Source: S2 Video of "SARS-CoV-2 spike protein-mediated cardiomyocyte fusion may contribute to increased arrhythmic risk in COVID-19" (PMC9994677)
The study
The authors transfect cardiomyocytes derived from human induced pluripotent stem cells (hiPSC-CMs) with a plasmid encoding the SARS-CoV-2 spike protein, and examine cell morphology, action potentials and calcium handling.

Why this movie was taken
It is a control for the calcium imaging. The cells are mock transfected, meaning they received an empty vector without spike; other movies in the set show untransfected and spike-transfected cells. Cells are loaded with the calcium indicator dye Fluo-4 (green, brighter when cytosolic calcium rises). They are plated on fibronectin-coated glass-bottom dishes, kept at 37°C and 5% CO2, and electrically field-paced at 1 Hz. Single panel, light microscope, 40X objective. The methods give 20 ms per frame for 20 s, which fits the 1000 frames, although only about half of the frames in the file are distinct. No clock or scale bar is visible in the frames supplied.

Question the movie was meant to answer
How does cytosolic calcium behave over time and across the field in paced cardiomyocytes that went through transfection without the spike gene?

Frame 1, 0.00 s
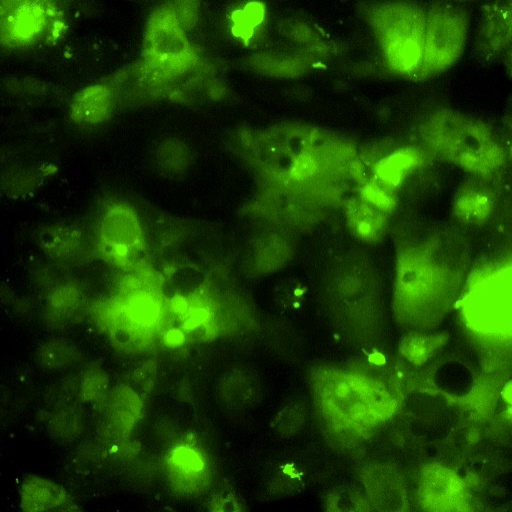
These cardiomyocytes turn an electrical pulse into a calcium signal that drives contraction. In heart muscle generally, each field stimulus depolarises the membrane and opens L-type channels, and the small calcium entry triggers ryanodine receptors to release much more from the sarcoplasmic reticulum. SERCA then pumps it back, while the sodium-calcium exchanger expels the rest. In hiPSC-derived cells, immature and poor in T-tubules, entry across the surface usually carries more of the load and the transient is slower. Gap junctions can help neighbours fire together. At 1 Hz, a healthy response should be one Fluo-4 rise and fall per second; this control asks whether that survives transfection without spike.

The culture is a patchy layer of spread cells, some abutting along narrow dark borders, with dim areas between them. Fluo-4 fills the cytoplasm but is excluded from round compartments, probably vacuoles. Resting brightness varies greatly from cell to cell, which could reflect dye loading or cell thickness as much as calcium. The compact, saturated bodies may be rounded, calcium-overloaded or dying cells, or debris, and clipping would hide any transient there. One frame cannot show whether the moderately bright, spread cells are between beats or already releasing calcium.

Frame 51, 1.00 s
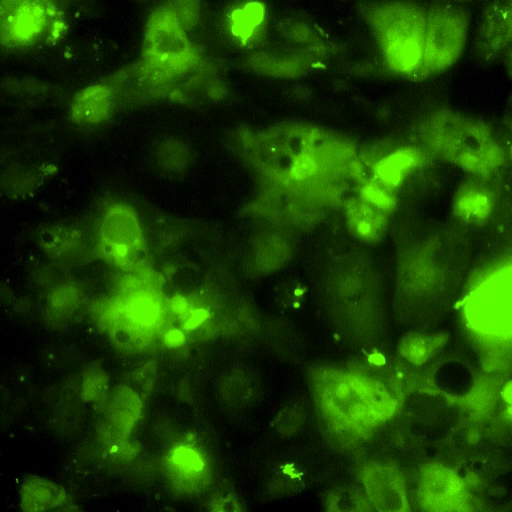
The paced cells complete one calcium cycle, and most return to the same phase after 1 s, as 1 Hz capture predicts. The first frame therefore caught them already recovering from a release. Fluo-4 falls quickly at first, then more slowly to a low at about 0.66 s, and surges across much of the field by 0.84 s before dropping again by 1.00 s. Fast release with slower clearance fits calcium entry and probable ryanodine-receptor release, followed by SERCA and sodium-calcium exchange. The near-simultaneous rise fits field stimulation; coupling may help but is not needed.

Beats are not identical in every cell. The broad cell beside the large saturated mass responds more weakly than its first-frame level implies, while one at the lower edge is brighter at 1.00 s than at the start. Alternans, delayed release or spontaneous activity could explain this. The bright central chain cycles strongly, so those cells are responsive rather than fixed in overload; the saturated clumps remain unreadable.

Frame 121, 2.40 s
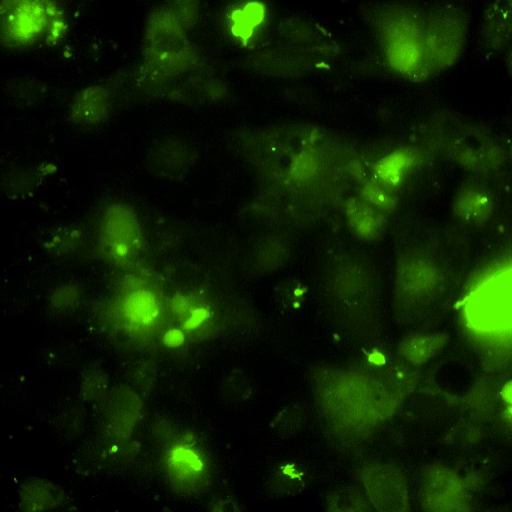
The paced cells clear one calcium load, fire again and are nearly back to rest by 2.40 s. Fluo-4 is lowest around 1.64 s and surges across most of the field by 1.78 s. A particle lying at the edge of a cell near the upper edge is pulled sideways as the signal falls and has returned by 2.2 s, so calcium release is followed by a twitch.

Release also occurs without a stimulus. At 1.44 s one of the paired cells near the upper edge lights up locally, and the signal spreads along that cell over about 0.2 s, before the next upstroke. Spontaneous ryanodine-receptor release spreading as a small wave is the likely cause.

The broad cell beside the saturated mass peaks late, at 1.90-2.02 s, while most neighbours decline. Its strong, weak, strong responses suggest alternans, though three beats cannot exclude irregular firing.

In the oval cell left of centre, a large rounded interior looks darker than its rim at the peak but brighter at rest. It is probably the nucleus, with a smaller relative rise.

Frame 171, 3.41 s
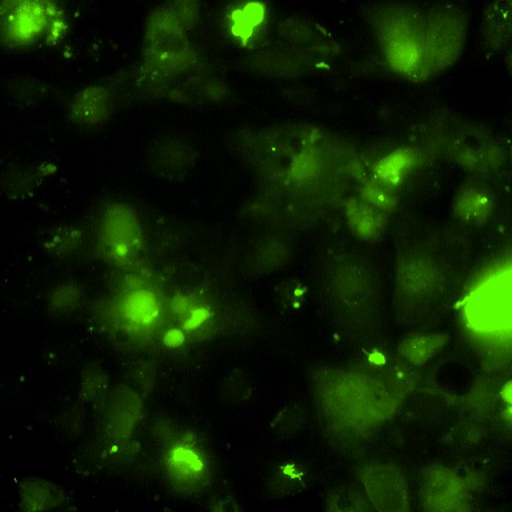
The mock-transfected cardiomyocytes answer another stimulus, keeping the 1 Hz rhythm. Fluo-4 is lowest around 2.65 s, peaks at 2.81-2.84 s and has mostly decayed by 3.25 s. Just before this beat, at 2.36-2.53 s, the paired cell that leaked earlier releases calcium locally again, which suggests a site with overfilled stores or sensitive ryanodine receptors.

The paced release is less uniform than the shared rhythm suggests. The broad cell beside the saturated mass responds only weakly this time. Strong, weak, strong, weak strengthens the case for alternans, though four beats cannot exclude irregular capture.

The oval cell's rim brightens around a darker centre at 2.91 s, and the contrast fades as calcium falls. The centre rises and peaks together with the rim, only by less, so this beat shows a smaller nuclear signal rather than a late one. Nuclear transients in human stem-cell-derived cardiomyocytes were slower than cytosolic ones under confocal imaging (PMC6466844); out-of-focus cytoplasm could hide such a lag here. The sharp holes in the large central cell stay dark throughout, supporting vacuoles there.

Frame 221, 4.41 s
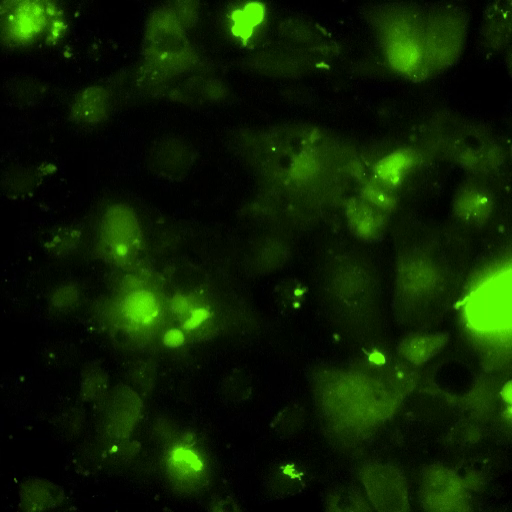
The paced cardiomyocytes fire a fifth time and clear the load within the same second. Fluo-4 is at its low near 3.65 s, high across most of the field at 3.75 s, falling by 3.91 s and close to rest by 4.25-4.41 s. The field's low matches the previous cycle, so removal roughly balances each beat's release and entry.

The broad cell beside the saturated mass responds strongly again: it brightens between 3.75 and 3.91 s, when most of the field declines, and stays raised at 4.07 s. It was weak at 2.91 s and strong at 3.91 s, the same beat phase, so strong, weak, strong, weak, strong now makes a good case for alternans.

It is not alone. Part of the vacuolated cell below the oval cell is also stronger on these beats, while a dim elongated cell above the large central cell and a cell at the lower edge are weaker now than one beat earlier. Their ryanodine receptors or stores may need more than one second to recover; action potentials could also alternate, which calcium alone cannot show. Such alternans cannot be due to spike.

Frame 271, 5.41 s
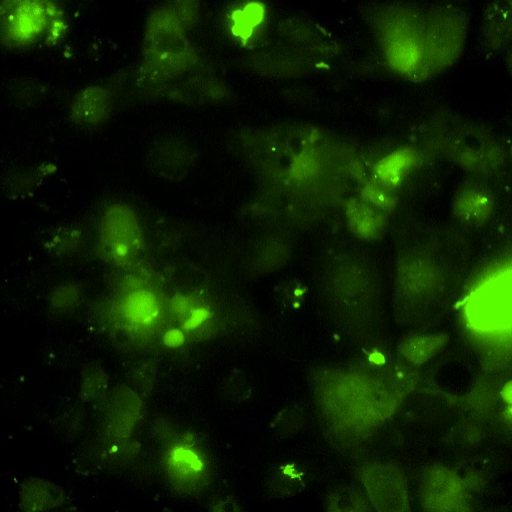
The mock-transfected cardiomyocytes take a sixth stimulus and again clear its calcium within the second. Fluo-4 is lowest near 4.65 s, high across most of the field at 4.75 s, peaks by about 4.84 s, clearly falls by 5.07 s and is close to the previous low by 5.41 s.

The field's rise is now about 9% smaller than on the first full beat, and non-beating bright debris is fading too. Photobleaching could therefore account for the shrinking signal, and a true fall in release cannot be read from it.

The broad cell beside the saturated mass gives only a modest rise and is near rest by 5.07 s, whereas it stayed raised at that phase one beat earlier. A weak beat is what alternans predicted, so slow recovery of its release machinery remains a likely explanation.

Rounded centres, probably nuclei, look darker than the surrounding cytoplasm near the peak in several other cells and less distinct during decay. Their smaller rise is enough to explain this, without a nuclear delay.

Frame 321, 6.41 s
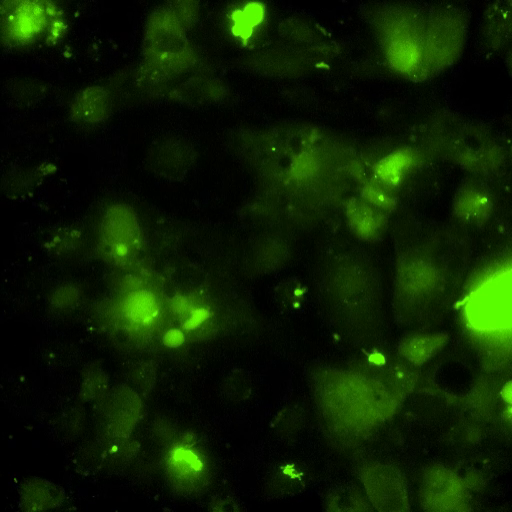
The mock-transfected cardiomyocytes release and clear a seventh calcium load. Fluo-4 is lowest near 5.65 s, high across most of the field by 5.75 s, well into decay at 6.07 s and near its previous low by 6.41 s. Just before the upstroke, at 5.57-5.69 s, the brightest chain cell shows a brief local rise that the stimulus did not trigger, probably spontaneous store release.

The broad cell beside the saturated mass takes its strong turn, as alternans predicted: it brightens from 5.75 to 5.91 s and stays raised at 6.07 s, when the cell across the narrow border is fading. The late peak suggests slow, regenerative recruitment of stores. In atrial myocytes lacking T-tubules, uncoupling of central from peripheral release has been proposed to sustain alternans (PMC9855423); something similar may happen here, though the spread itself is not resolved.

The rounded cell beside the chain does the reverse: its transient is narrower than one beat earlier, about 290 ms wide at half height against 335 ms. The small dark region inside the broad cell shows best when that cell's calcium is high; it could be a vacuole or a nucleus.

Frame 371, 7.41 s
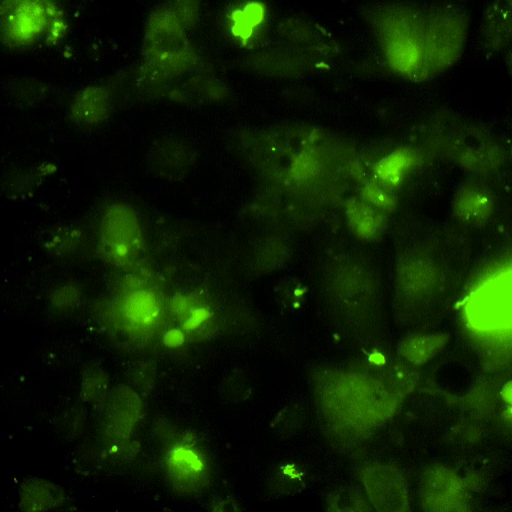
The mock-transfected cardiomyocytes answer an eighth stimulus, but two cells release calcium before it arrives. From about 6.57 s a spot at the outer side of one paired cell near the upper edge brightens and spreads inward until the upstroke. The cell across the border from the broad cell shows a fainter local rise at 6.61-6.65 s, and its paced transient is then smaller than on the beats either side, as expected if its stores were partly spent.

Fluo-4 is lowest across the field near 6.65 s, high at 6.75 and 6.91 s and falling steeply by 7.07 s. The field's low is steady, yet the chain's end cell and the large cell at the lower right have crept brighter at rest, so calcium balance is not identical everywhere.

The broad cell beside the saturated mass takes its weak turn. It is slightly dimmer at 7.41 s than at 6.41 s, which followed a strong beat, so a late, large release probably leaves calcium still being cleared and less time for recovery. The rounded cell beside the chain has its broader transient on this beat, opposite to the broad cell.

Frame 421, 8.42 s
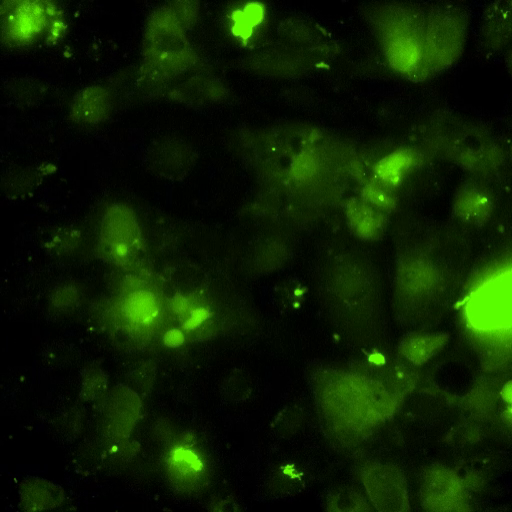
The mock-transfected cardiomyocytes release and clear a ninth calcium load. Fluo-4 is lowest near 7.66 s, high across most of the field at 7.76 s, mostly decayed by 8.08 s and close to the previous low by 8.42 s, so removal still roughly balances each beat.

The broad cell beside the saturated mass takes its strong turn: it brightens until 7.92 s while the cell across the border fades, and stays raised at 8.08 s. It is again slightly brighter at 8.42 s than at 7.41 s, after its weak beat. That repeat supports incomplete clearance after each large release, though it may accompany the alternans rather than cause it. The small cell just below it follows the same pattern.

The chain cells do not recover in step. The end cell farthest from the brightest one falls first, while the other two still clip, and narrow dark borders separate them. They probably share a trigger but clear calcium individually, although clipping hides how far the brighter two have fallen.

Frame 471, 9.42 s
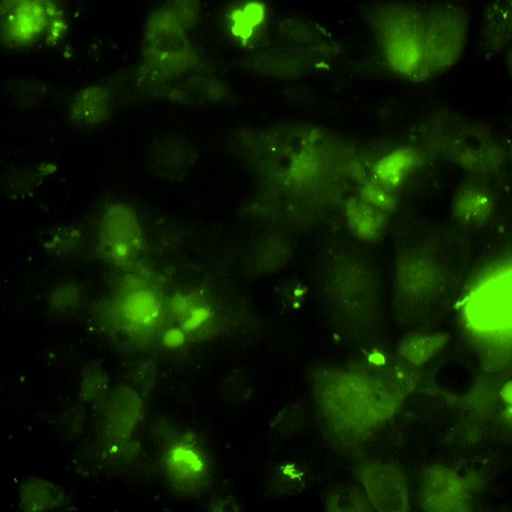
The mock-transfected cardiomyocytes answer a tenth stimulus and clear its calcium within the second. Fluo-4 is lowest near 8.66 s, high at 8.76 and 8.92 s, clearly lower by 9.08 s and near rest by 9.42 s.

The broad cell beside the saturated mass takes its weak turn, rising only modestly and falling sooner than on strong beats. The rounded cell beside the chain does the reverse: its transient is larger and broader than one beat earlier, about 325 ms wide at half height against 290 ms. Opposite-phase alternans is therefore present in some neighbours. It is not general: the large central cell and the chain's end cell follow nearly the same course on this beat and the last.

The rounded cell starts to rise at the same moment on both beats, so its long beat comes from how much it releases and how long the signal lasts, not from a late trigger. Alternating recovery of stores or ryanodine receptors fits; alternating action-potential duration could do the same.

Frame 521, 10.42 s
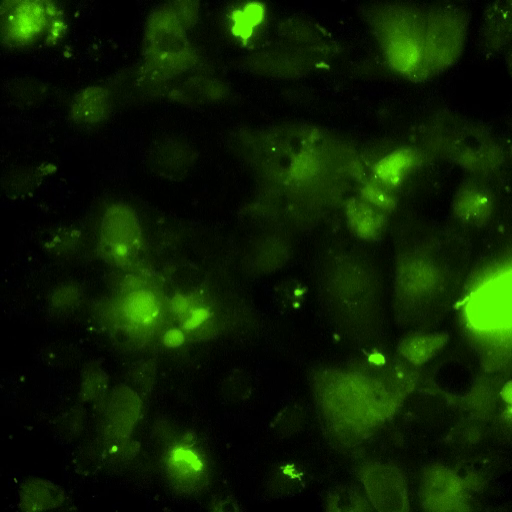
The mock-transfected cardiomyocytes release and clear an eleventh calcium load. Fluo-4 is lowest near 9.66 s, high across most of the field at 9.76 s and near its previous low by 10.42 s. The peak is now about 18% smaller than on the first full beat while non-beating debris also dims, so bleaching is the simplest reason.

The broad cell beside the saturated mass takes its strong turn, brightening until 9.92 s around a small dark spot and staying raised at 10.08 s. The small cell just below it is strong on the same beats. The rounded cell beside the chain shortens and weakens its response, as opposite-phase alternans predicted, whereas the large central cell, the cell across the border and the chain's end cell keep much the same course as one beat earlier.

A shift in trigger timing could not enlarge one cell's signal, shrink another's and leave others unchanged. Alternating recovery of each cell's own stores or ryanodine receptors therefore seems more likely, although voltage could alternate too. The broad cell is again slightly brighter at rest after its strong beat, which fits unfinished clearance.

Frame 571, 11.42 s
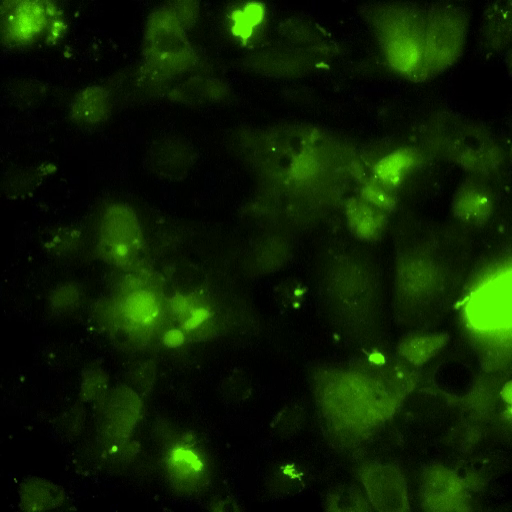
The mock-transfected cardiomyocytes answer a twelfth stimulus and clear most of its calcium within the second. Fluo-4 is lowest near 10.66 s, high at 10.76 and 10.92 s, clearly lower by 11.08 s and near rest by 11.42 s.

The broad cell beside the saturated mass takes its weak turn, while the rounded cell beside the chain takes its long one, about 340 ms wide at half height against 270 ms one beat earlier. The difference between its two kinds of beat is growing. The residue follows it too: the rounded cell is slightly brighter at 11.42 s than at 10.42 s, so unfinished clearance seems to follow each cell's own larger or longer beat.

The chain's end cell is also slightly brighter at rest than one beat earlier, but it has been creeping up on every beat. That is a slow drift, not alternation, and because bleaching should dim it, its resting calcium has probably risen a little.

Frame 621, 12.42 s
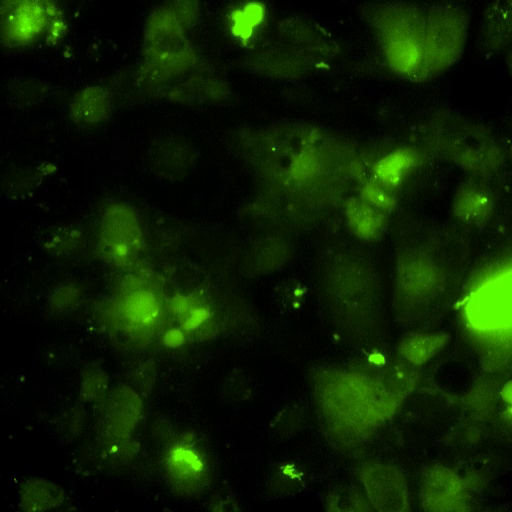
The mock-transfected cardiomyocytes release and clear a thirteenth calcium load. Fluo-4 is lowest near 11.66 s, high across most of the field at 11.76 s, clearly falling by 12.08 s and near rest by 12.42 s.

The broad cell beside the saturated mass takes its strong turn, brightening until 11.92 s and staying raised at 12.08 s, while the rounded cell beside the chain is weaker and shorter than one beat earlier. The opposite-phase pattern has not faded, suggesting a stable two-beat cycle rather than a passing disturbance. In rabbit atrial cells, alternans needed pacing at 1.6-2.5 Hz at room temperature (PMC9855423); slow, immature calcium recycling probably lowers that limit here.

Regular 2:1 capture in the broad cell is the main alternative, because widefield images mix in blurred light from neighbours. However, the dark spot inside it also sharpens on weak beats, which blurred light cannot produce. The cell therefore releases or admits a little calcium at each stimulus, and alternating release fits better.

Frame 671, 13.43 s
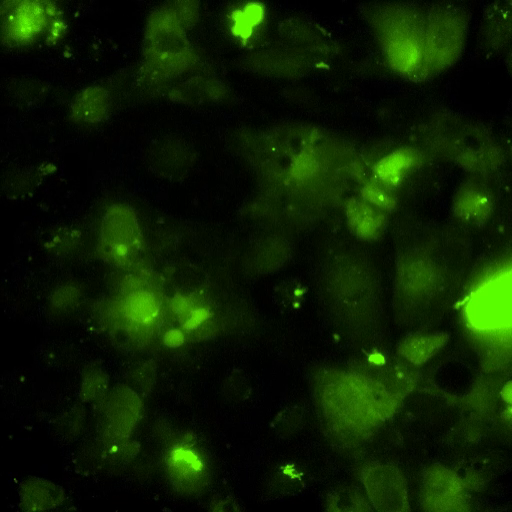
The mock-transfected cardiomyocytes answer a fourteenth stimulus and clear most of its calcium within the second. Fluo-4 is lowest near 12.67 s, high at 12.77 and 12.93 s, clearly lower by 13.09 s and near rest by 13.43 s.

The broad cell beside the saturated mass takes its weak turn, with a modest rise that is largely gone by 13.09 s, and is slightly dimmer at 13.43 s than one beat earlier. The rounded cell beside the chain takes its large, long turn, so the two-beat cycle persists. The cell across the narrow border from the broad cell gives much the same transient on both kinds of beat.

In coupled heart tissue, gap junctions tend to even out voltage between neighbours. An alternating cell beside a steady one therefore suggests weak coupling, or alternation set by each cell's own calcium stores. For the study, this control keeps the 1 Hz rhythm but is not beat-to-beat uniform, so alternation alone could not be blamed on spike.

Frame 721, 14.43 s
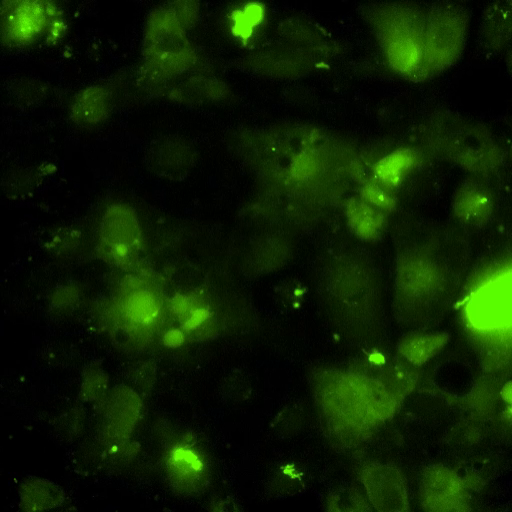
The mock-transfected cardiomyocytes take a fifteenth stimulus and clear its calcium within the second. Fluo-4 is lowest near 13.67 s, high across most of the field at 13.77 s, mostly decayed by 14.09 s and near rest by 14.43 s.

The broad cell beside the saturated mass takes its strong turn. It begins to rise with its neighbours, then keeps brightening to about 13.95 s and stays raised at 14.09 s, while the cell across the border and the chain's end cell are already dimming. On weak beats the same early rise stops sooner. The early part may be calcium entry with limited release, and the continued rise a slow, regenerative emptying of stores that fails on weak beats.

The rounded cell beside the chain takes its weak turn, with a rise about a quarter smaller than one beat earlier. The dark spot in the broad cell remains faintly visible late in the decay, so a small vacuole is as likely as a nucleus.

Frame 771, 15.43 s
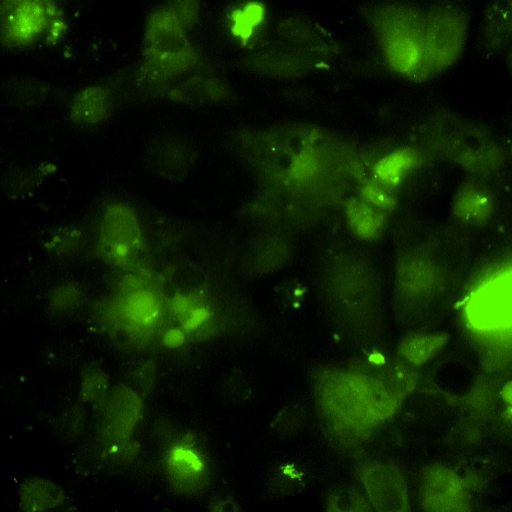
The mock-transfected cardiomyocytes answer a sixteenth stimulus and clear most of its calcium within the second. Fluo-4 is lowest near 14.67 s, high at 14.77 and 14.93 s, clearly lower by 15.09 s and near rest by 15.43 s, so removal still keeps pace.

The broad cell beside the saturated mass takes its weak turn and ends slightly dimmer than one beat earlier. The rounded cell beside the chain takes its long turn and ends slightly brighter, so each cell's residue follows its own beat.

Most of the field, including the chain's end cell, the paired cells and the large central cell, goes on rising to about 14.87 s, as it did one beat earlier. Their timing gives no sign of alternation. The rounded cell, too, starts rising at the same time on long and short beats, within one 40 ms image. Later excitation therefore cannot explain its longer signal; more release, slower removal or a longer action potential could.

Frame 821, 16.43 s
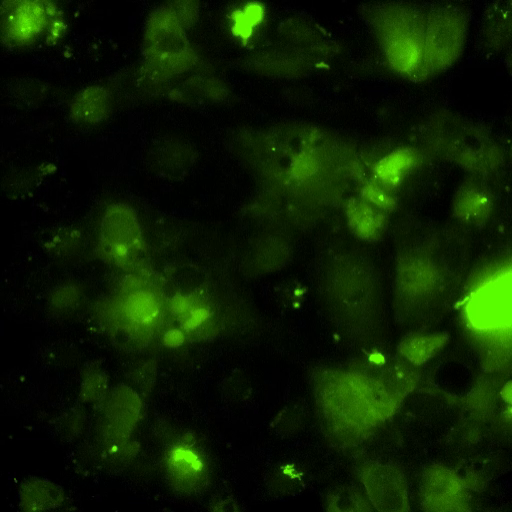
The mock-transfected cardiomyocytes take a seventeenth stimulus and clear its calcium within the second. Fluo-4 is lowest near 15.67 s, high across most of the field at 15.77 s, well into decay by 16.09 s and near rest by 16.43 s.

The broad cell beside the saturated mass takes its strong turn, brightening from 15.77 to 15.93 s around its dark spot and staying raised at 16.09 s. The small cell just below it and part of the vacuolated cell below the oval cell are strong on the same beats. The rounded cell beside the chain is weak, with a rise only about 60% of that one beat earlier. The large central cell, the paired cells and the chain's end cell barely differ between beats.

A late stimulus would shift every cell alike, so the broad cell's late peak probably arises within the cell, from slow store recruitment. The cell above and to the right of the chain keeps a sharp dark hole throughout rise and decay, suggesting a vacuole rather than a lagging nucleus.

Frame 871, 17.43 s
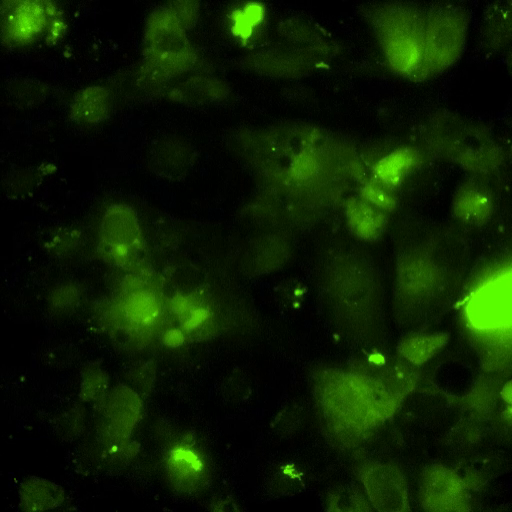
The mock-transfected cardiomyocytes take an eighteenth stimulus and clear most of its calcium within the second. Fluo-4 is lowest near 16.67 s, high across most of the field at 16.77 and 16.93 s, clearly lower by 17.09 s and near rest by 17.43 s.

The broad cell beside the saturated mass takes its weak turn, rising modestly and ending slightly dimmer than one beat earlier, so the two-beat cycle persists.

The rounded cell beside the chain gives its large beat: it brightens strongly between 16.77 and 16.93 s and stays raised at 17.09 s, when the chain has largely dimmed. It lasts about 350 ms at half height, against 245 ms one beat earlier, yet starts at the same time, so the transient is longer rather than shifted. Prolonged store release, slower SERCA uptake or a longer action potential could cause this. By 17.43 s it has almost recovered, slightly less than after its short beat, so one second nearly suffices for clearance.

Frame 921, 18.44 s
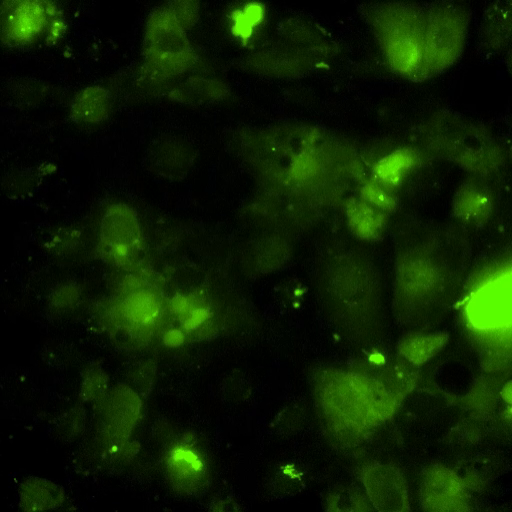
The mock-transfected cardiomyocytes take a nineteenth stimulus and clear its calcium within the second. Fluo-4 is lowest near 17.68 s, high across most of the field at 17.78 s, largely decayed by 18.10 s and near rest by 18.44 s.

The broad cell beside the saturated mass takes its strong turn, brightening until 17.94 s while most of the field dims. It remains raised at 18.10 s and slightly so at 18.28 s, so its late release again leaves a longer clearance tail.

The rounded cell beside the chain has no late rise on this beat and has fallen by 18.10 s; its transient is smaller and much shorter than one beat earlier. This cell's alternation has grown over the recording, from a few per cent at first to about a third of its rise now. The broad cell has alternated strongly from the start. Gradual change in store filling, receptor recovery or excitability could deepen it; one fixed, slow release process could not.

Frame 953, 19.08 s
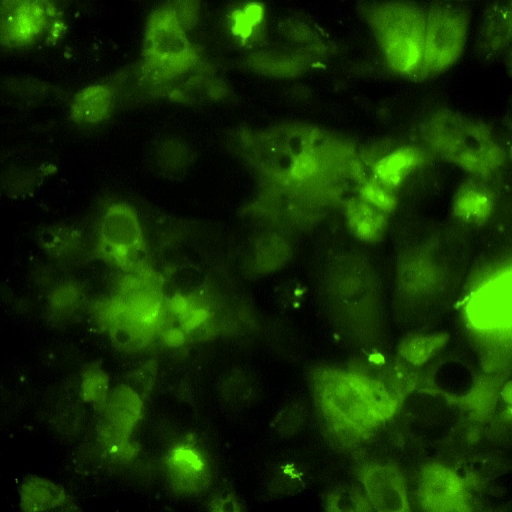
The mock-transfected cardiomyocytes take a twentieth stimulus, and the field is still clearing its calcium at 19.08 s. Fluo-4 is lowest near 18.68 s, high across most of the field by 18.76 s, slightly higher at 18.86 s and falling by 18.98 s, so the 1 Hz rhythm persists.

The broad cell beside the saturated mass takes its weak turn: by 19.08 s it is about as bright as at 18.44 s, while most neighbours remain raised, as the two-beat cycle predicted.

The rounded cell beside the chain again has its long beat, staying bright until about 18.98 s while the chain dims. The vacuolated cell just above it also rises gradually and stays raised, but it does so on every beat, so it recruits or clears calcium slowly without alternating.

This control therefore shows reliable pacing without spike, but not uniform beats. Fluo-4 alone cannot say whether voltage or calcium stores drive the alternation.

